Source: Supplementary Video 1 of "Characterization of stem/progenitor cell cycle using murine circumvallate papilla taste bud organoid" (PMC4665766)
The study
The authors culture tissue from the mouse circumvallate papilla (a taste bud-bearing structure on the tongue) in Matrigel with EGF, Noggin, R-spondin and Wnt-conditioned medium to make three-dimensional taste bud organoids, and use live imaging to study their cells and cell cycles.

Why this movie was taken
It is part of the basic description of the culture, covering days 2-5; a companion movie covers days 9-12. The organoid comes from a yellow cameleon 3.0 (YC) transgenic mouse. Green is the YFP fluorescence of that transgene, used here to show the cells and the organoid's shape; it is not presented as a calcium measurement. The methods say live imaging used organoids passaged 2-3 times (broken into single cells and re-embedded). Single view: confocal z-stacks (3-5 µm steps, x20 objective) rendered in 3D with Imaris, inside a grid box. One stack every 30 min; the printed clock (h:min:s) runs from 0:00:00 to 68:00:00. Scale bar 50 µm.

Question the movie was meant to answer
What happens to the size, shape and visible cell arrangement of a young taste bud organoid over about three days in culture?

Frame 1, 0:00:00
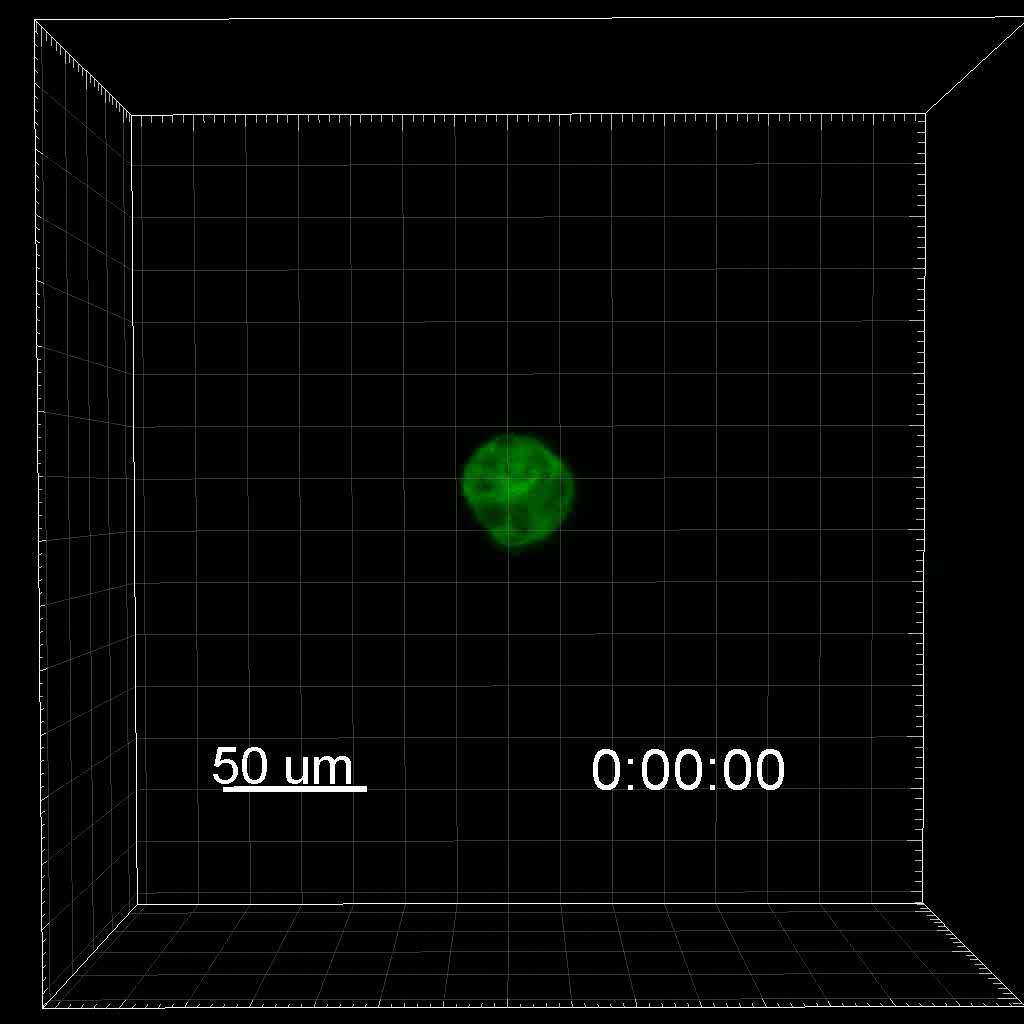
The circumvallate papilla keeps its taste buds supplied with new cells from stem/progenitor cells, because mature taste cells live only for days to weeks. In this culture, Matrigel stands in for basement membrane, EGF drives proliferation, Wnt and R-spondin sustain progenitor self-renewal, and Noggin blocks BMP signals that would favour differentiation. Under these conditions a dispersed progenitor can rebuild a multicellular epithelial cluster; the movie asks how such a cluster grows and arranges its cells from about day 2 to day 5. Every cell that expresses the cameleon transgene is visible through its YFP, which here reports cell presence and shape, not calcium.

At the start the organoid is already a small, compact cluster about 40 µm across, so several divisions have probably taken place since seeding, although aggregation of a few cells cannot be excluded. Its cells hold together tightly under a smooth, nearly round outline, as expected when cell-cell adhesion and cortical tension minimise exposed surface. Rounded dim patches several micrometres wide sit within brighter YFP; these are probably nuclei, since cameleon of this type is largely cytoplasmic, and they suggest several cells packed together. No single large central cavity is evident, though this 3D projection could hide a small lumen.

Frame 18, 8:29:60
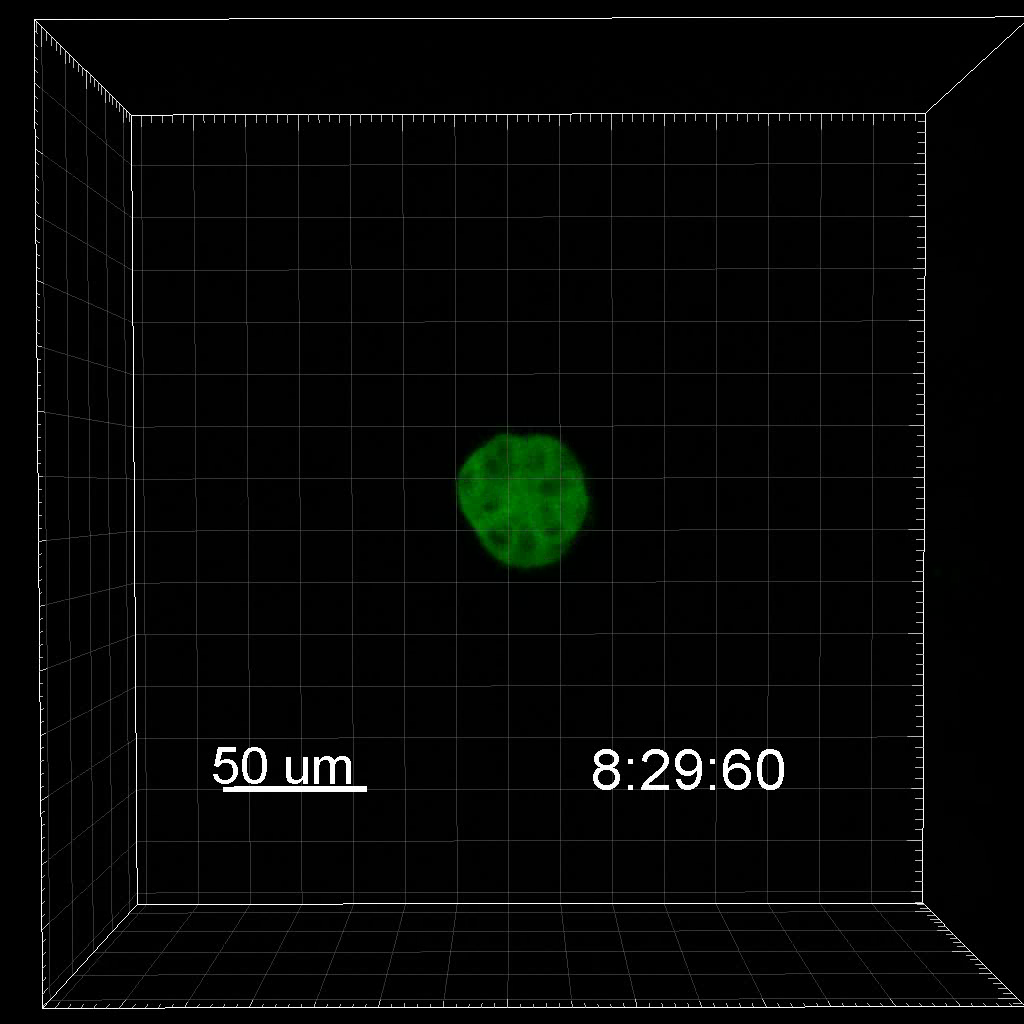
The organoid is growing as a solid, cohesive cell cluster. Its mean diameter rises from about 40 to 47 µm, which is roughly a 60% gain in volume if its unseen depth grew equally. Cell growth and division driven by the EGF- and Wnt-rich medium probably account for this, though no single division can be followed here, and swelling could contribute.

The cells keep rearranging as they grow: the cluster bulges on one side near 3 h, lengthens along one axis by 4 h and along a different one by 7 h, then rounds up again with a shallow notch. Shifting cell contacts, division forces or rotation of the whole cluster could each produce this.

About eight to ten dim, probable nuclei now lie mostly near the rim around YFP-filled cytoplasm, against about six or seven half an hour into the movie. This hints that the outer cells hold their nuclei toward the Matrigel, but it does not prove polarity. The centre stays bright, so no sizeable lumen has opened.

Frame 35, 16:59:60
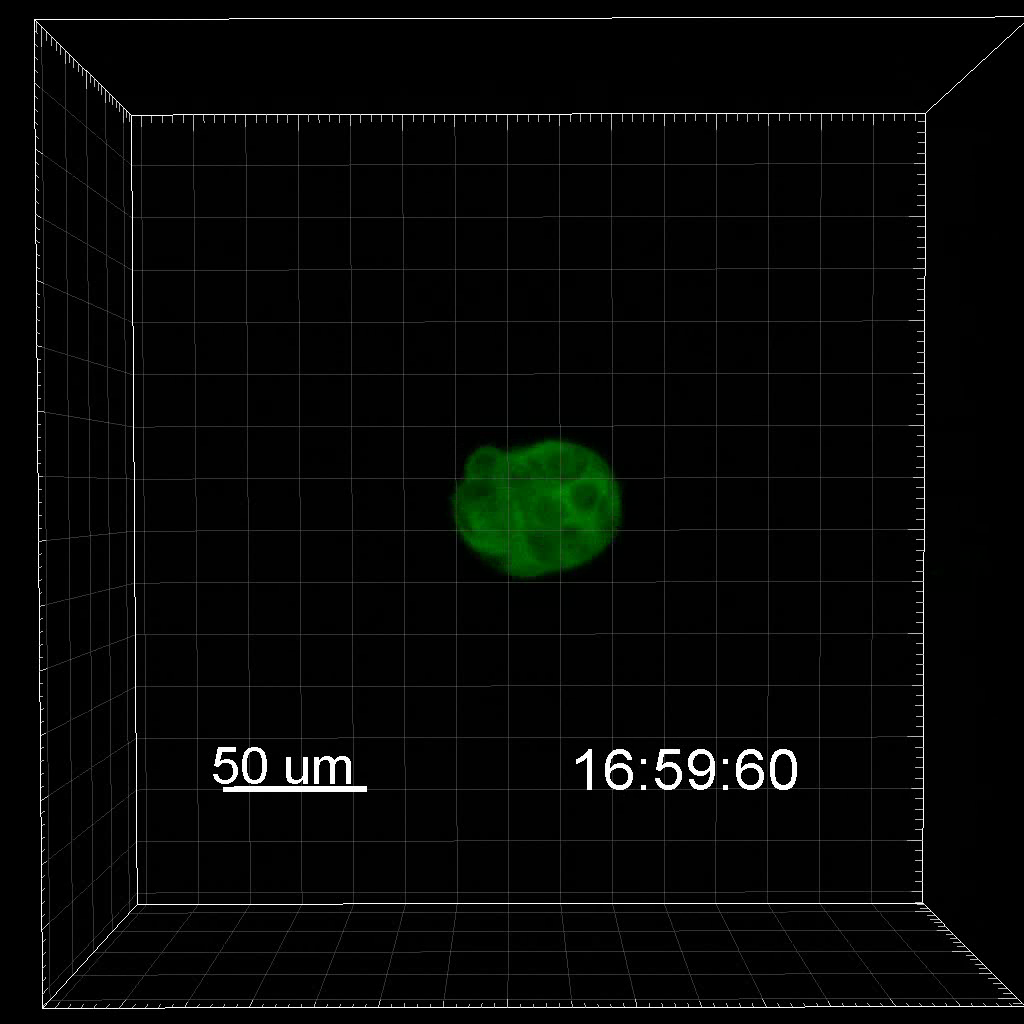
The organoid keeps growing as a solid, cohesive cluster, but it no longer stays round. Two cells with bright rims bulge from one side at 10:30-11:30 and are drawn back in by 12:30. From 14:30 the cluster lengthens, reaching about 64 by 43 µm at 16:00, and it now measures roughly 60 by 48 µm, with about 30% more projected area than at 8:30. Proliferation probably underlies the growth, but the abrupt lengthening is too fast to be growth alone; neighbour exchange, oriented divisions or a long side turning into view could explain it. Between 15:00 and 17:00 the long axis swings by about 25°, and a large probable nucleus near its tip moves the same way, so the whole cluster is probably turning.

One rounded cell, about 13 µm across with a dim probable nucleus, now bulges from the rim beside a notch. It may be rounding for mitosis, loosening its contacts or simply being displaced; no division or detachment is seen.

Probable nuclei now appear across the interior as well as near the edge, which weakens the case for early polarity. No central lumen is evident. A uniform one-quarter fall in YFP at 16:00 is too sudden and even to be biological and probably reflects imaging.

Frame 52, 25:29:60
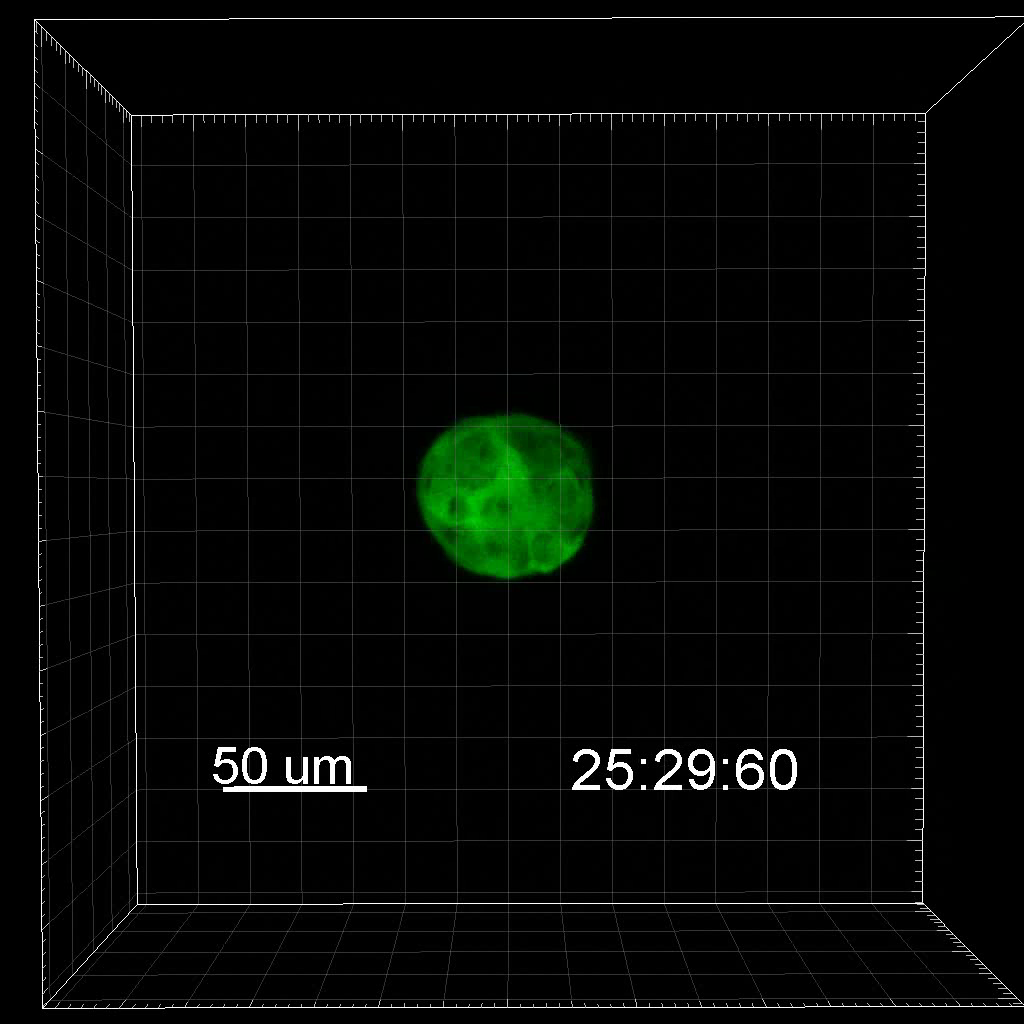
The organoid turns as a whole while it grows. Cells at the rim, the texture farther in and the outline shift round in the same direction, at roughly 20-30° per hour for the cells and more slowly for the outline. The bulging cell beside the notch is carried round the rim and is out of view by 18:30, with no detached cell seen. A dimmer lobe, plain by 21:00, travels along the edge by more than a quarter turn by 25:30. Coordinated crawling of the outer cells on Matrigel is the likely motor, as coherent rotation is known in developing mammary acini (PMC4686989); no movement of single cells against the matrix is resolved here.

Growth continues beneath this motion. Projected area dips slightly by 18:30, peaks about 40% above its 17:00 value near 24:00, then ends about 30% above it, with a smooth, nearly round outline of about 63 by 58 µm. Proliferation probably drives the gain; the dips fit turning or compaction rather than cell loss.

YFP climbs steadily through the interval and differs between cells. Much of this only regains the level before the sudden fall at 16:00; more transgene product or thicker cell layers could add to it. Cytoplasm still fills the centre around probable nuclei, with no clear lumen.

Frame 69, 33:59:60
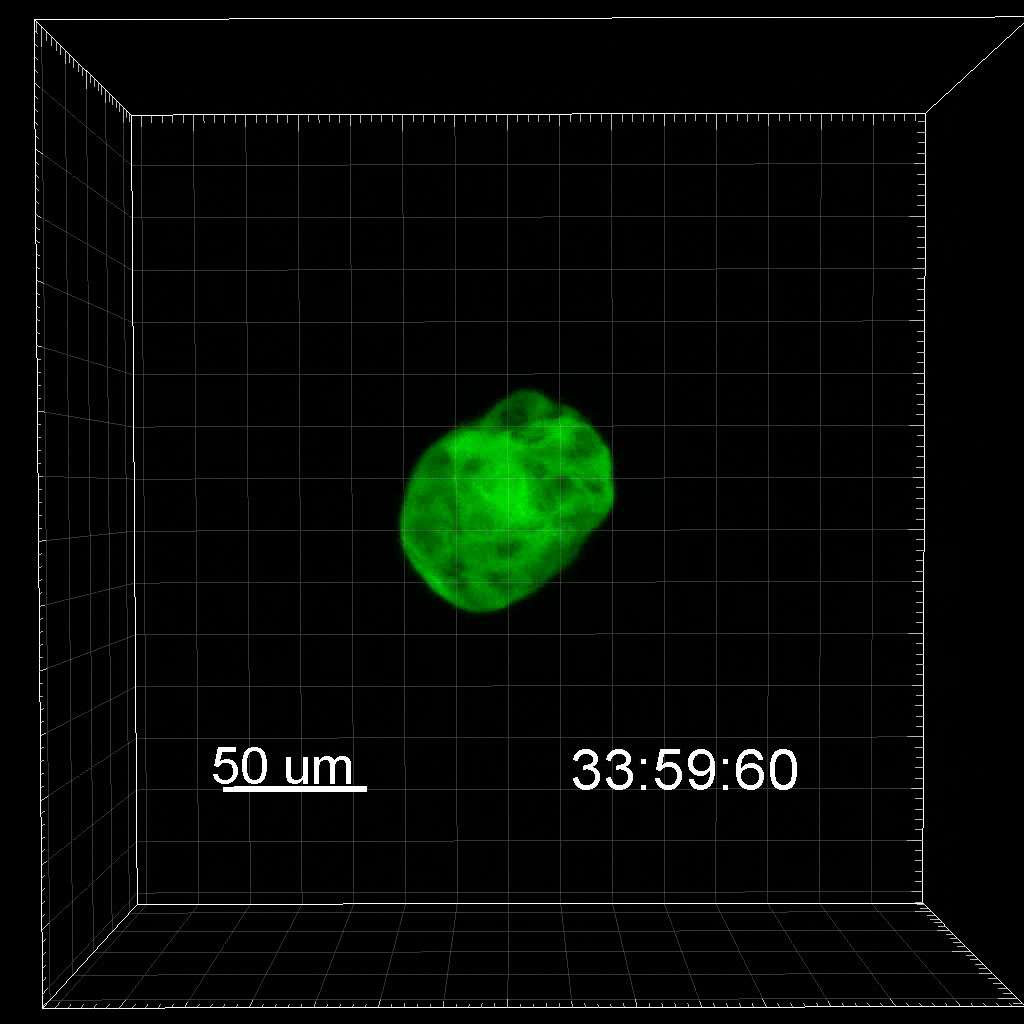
The organoid grows more in this interval than in either of the two before it, and it stays a solid cluster. It now measures roughly 84 by 65 µm, with about 45% more projected area, although turning a longer side into view could account for part of that. About a dozen or more probable nuclei can be seen at once from 30:00, against about eight to ten at 8:30. This supports proliferation over swelling, though no single division can be followed.

The whole cluster keeps turning in the same direction until about 30:00, then slows as its long axis settles. Its cells also shift within it. A tapered bulge at 27:00 is gone by 28:30, notches divide the cluster into lobes at 30:00, and it is compact again by 32:30. At 34:00 a dimmer lobe about 25 µm wide, probably one to a few cells, protrudes from the rim. Rotation carries some lobes out of view, while adhesion and cortical tension probably smooth others.

YFP rises by about a quarter more, from extra transgene product, thicker tissue or both. Bright cytoplasm rings small dark cores in a few cells at 31:00; these are probably nuclei, though vacuoles or tiny lumens are possible. No central lumen is evident.

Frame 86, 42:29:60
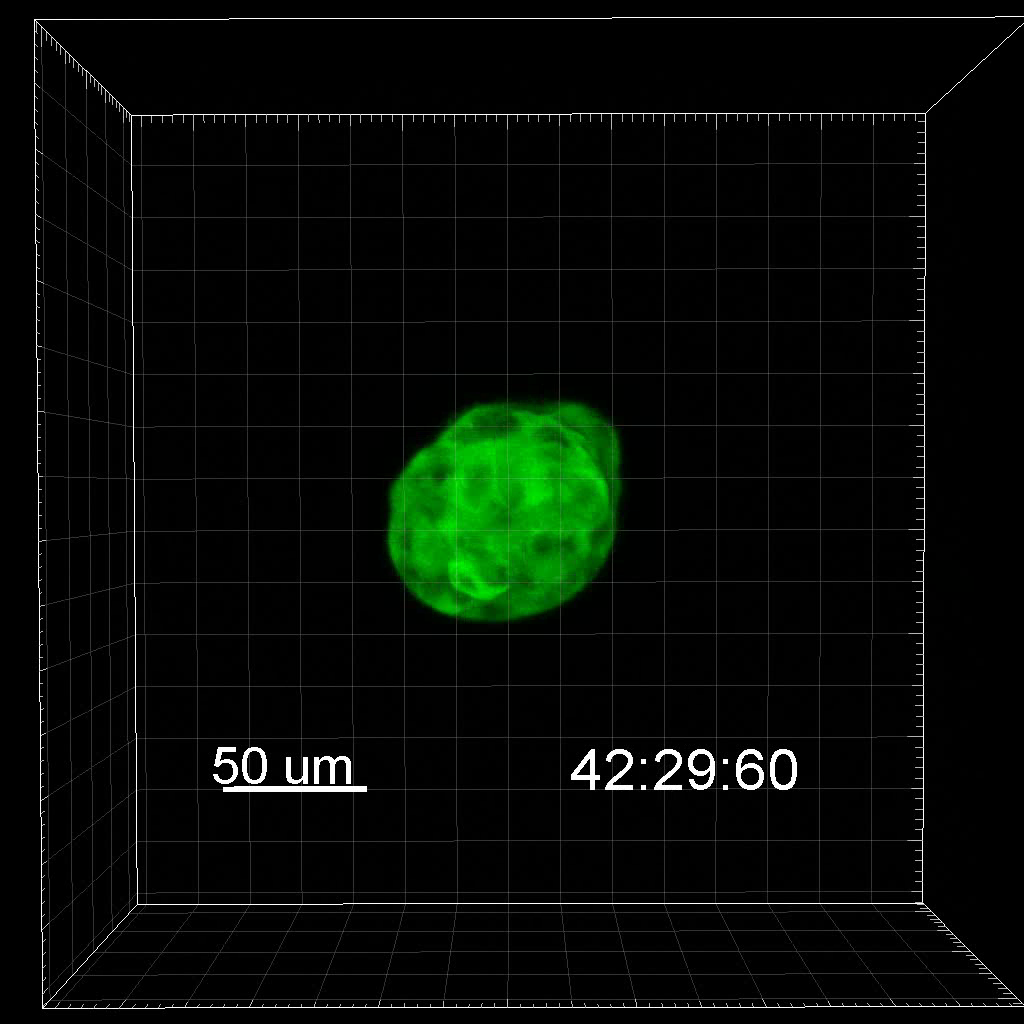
The organoid is still growing by packing in cells, probably through proliferation: about 15 to 20 or more probable nuclei are now visible at once, YFP-filled cytoplasm fills the spaces between them, and projected area ends about 25% larger. Growth in outline is uneven. The lobe seen at 34:00 has merged by 35:30, a cleft divides the cluster at 38:30 and closes within an hour, and the cluster reaches about 99 by 73 µm at 40:00-41:00. It then shortens to about 90 by 75 µm at 42:30, with a dimmer lobe behind one edge.

The cells are meanwhile carried round the cluster together. A bright cell on the rim at 37:30 can be followed through most of the next five hours as it moves along the edge, and by 42:00 it faces the viewer as a bright crescent around a dark core. Its rim neighbours shift the same way at about 10° per hour, although the long axis holds still until 41:00 and only then swings. The cells may therefore be streaming round the cluster, or the cluster tumbling about more than one axis. Turning its length toward the viewer, or compaction, best explains the late 8% loss of projected area; no cells are seen leaving. The core may be a nucleus, vacuole or tiny lumen; no central lumen is evident.

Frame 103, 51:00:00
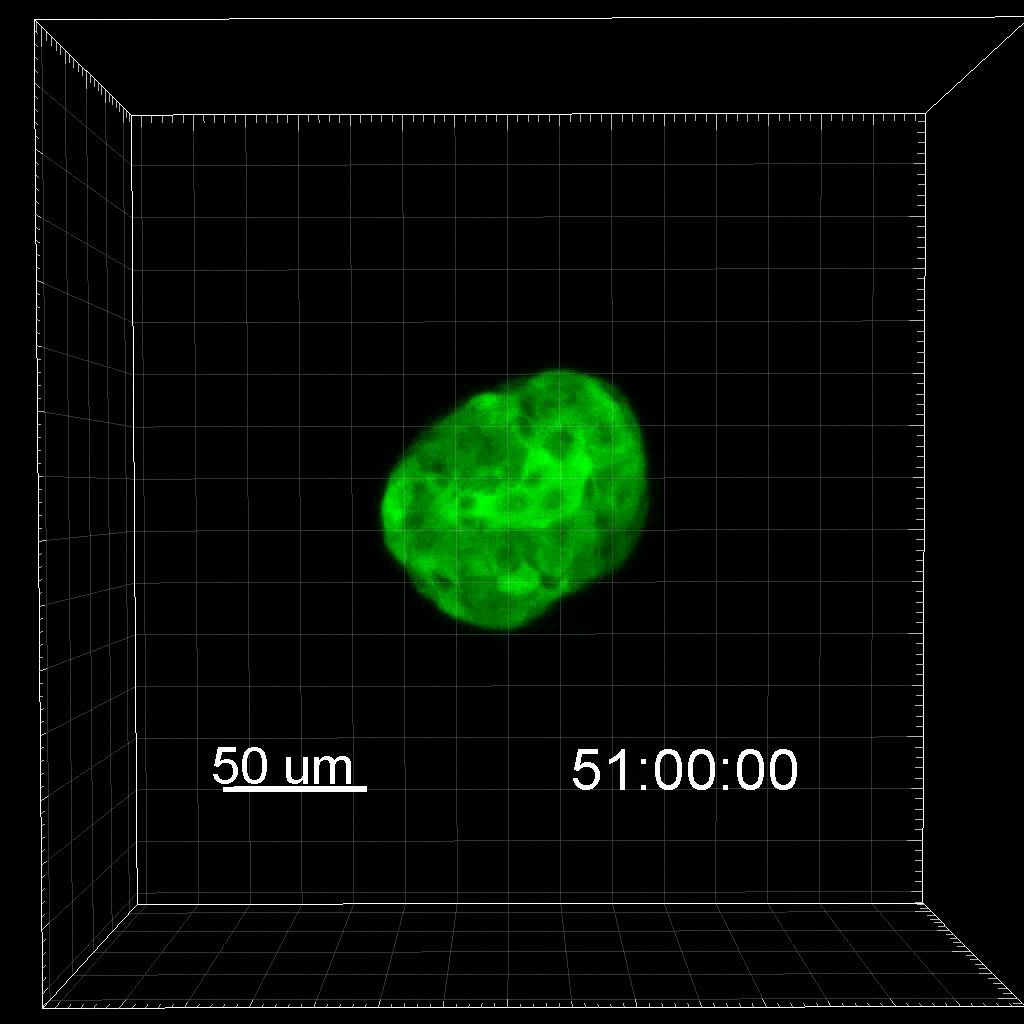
The whole organoid turns steadily through this interval, at roughly 15-20° per hour, in the same direction as in earlier hours. Everything visible is carried along: the dimmer lobe behind one edge at 42:30 crosses to the next side by 44:00-44:30 and then on toward the opposite flank, and a YFP-rich band through the cluster swings with the rim cells. A turn approaching half a revolution in 8.5 h, shared by edge and interior, fits collective rotation better than cells wandering separately.

The cluster stays solid and still grows, now about 101 by 82 µm with nearly 25% more projected area than at 42:30. Most of that gain appears between about 45:00 and 47:30, then the outline nearly plateaus. Proliferation probably underlies it, with about 20 or more probable nuclei now visible, but the step probably also reflects a broader face turning into view.

Local shape change continues as well: a bulge beside a deep notch at 47:00 is smoothed by 49:30, by adhesion and cortical tension or by turning away. The YFP-rich band takes shape from 44:00, near where the bright crescent had been, and encloses dark probable nuclei. Neighbouring cells with more YFP, or overlapping layers, could produce it. No central lumen is evident.

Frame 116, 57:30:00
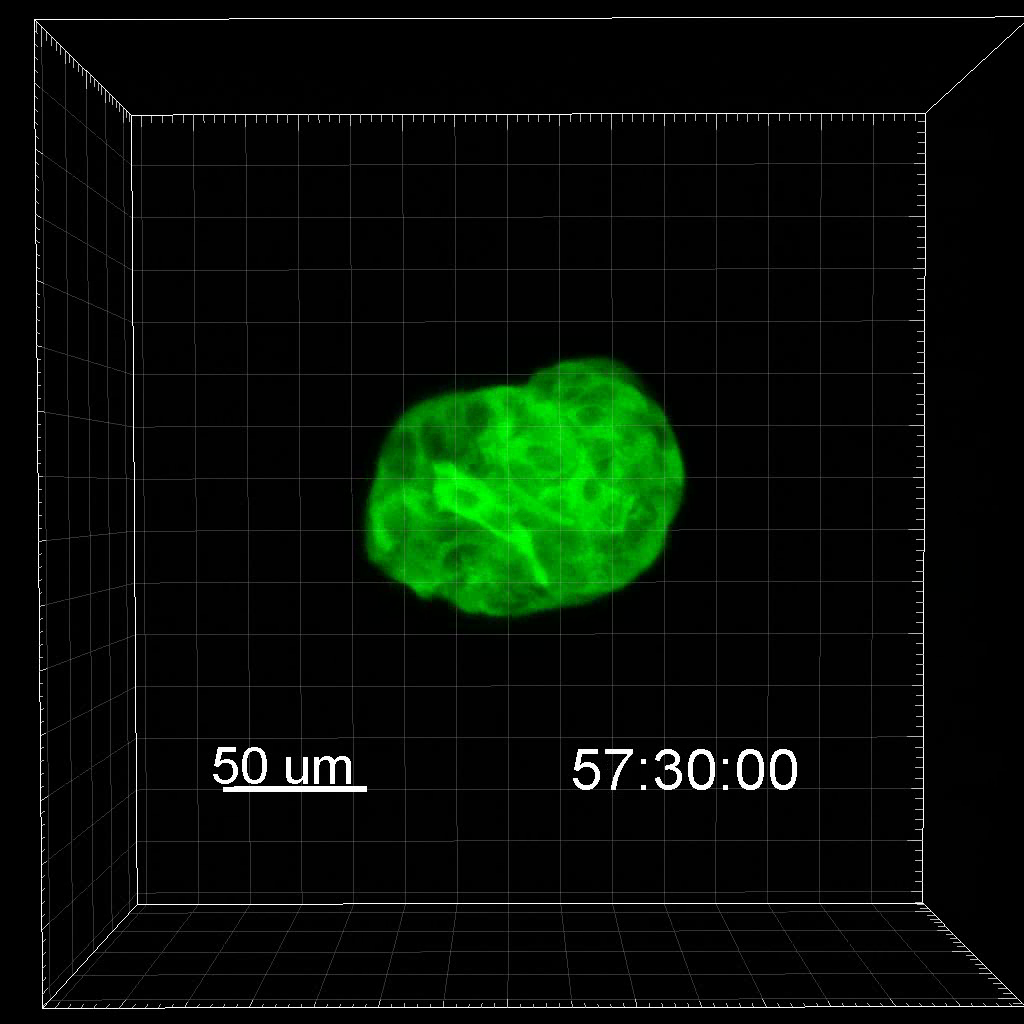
The organoid keeps growing as a solid cluster, now about 117 by 88 µm with nearly 25% more projected area. Most of its lengthening comes by 54:00, then slows. Proliferation probably supplies the cells, but this early step again suggests that reshaping adds to it.

The steady turning of the previous hours ends. From 51:00 to about 57:00 the pattern drifts slowly back the other way, by roughly 30° in all. An angular bright cell on the rim moves with this drift between 52:00 and 53:00 and is lost from view by 54:00. A change in the balance of forces between outer cells and Matrigel could stall rotation, but the movie does not show the cause.

Cell shapes now look more varied. Several narrow cells stand side by side, roughly perpendicular to one flank, at 52:00, but this order does not clearly last. A broad, branched group of YFP-rich cells crosses the interior at 52:00-55:00. By 56:00 one rounded YFP-rich cell with a dark probable nucleus stands out; from 57:00 it seems to taper into a thin extension, the whole structure spanning about 55 µm at 57:30. It may be one cell stretched between neighbours, or several overlapping cells. Mature taste cells are spindle-shaped, but shape alone does not show differentiation. A dimmer lobe bulges from 55:30 and persists. No central lumen is evident.

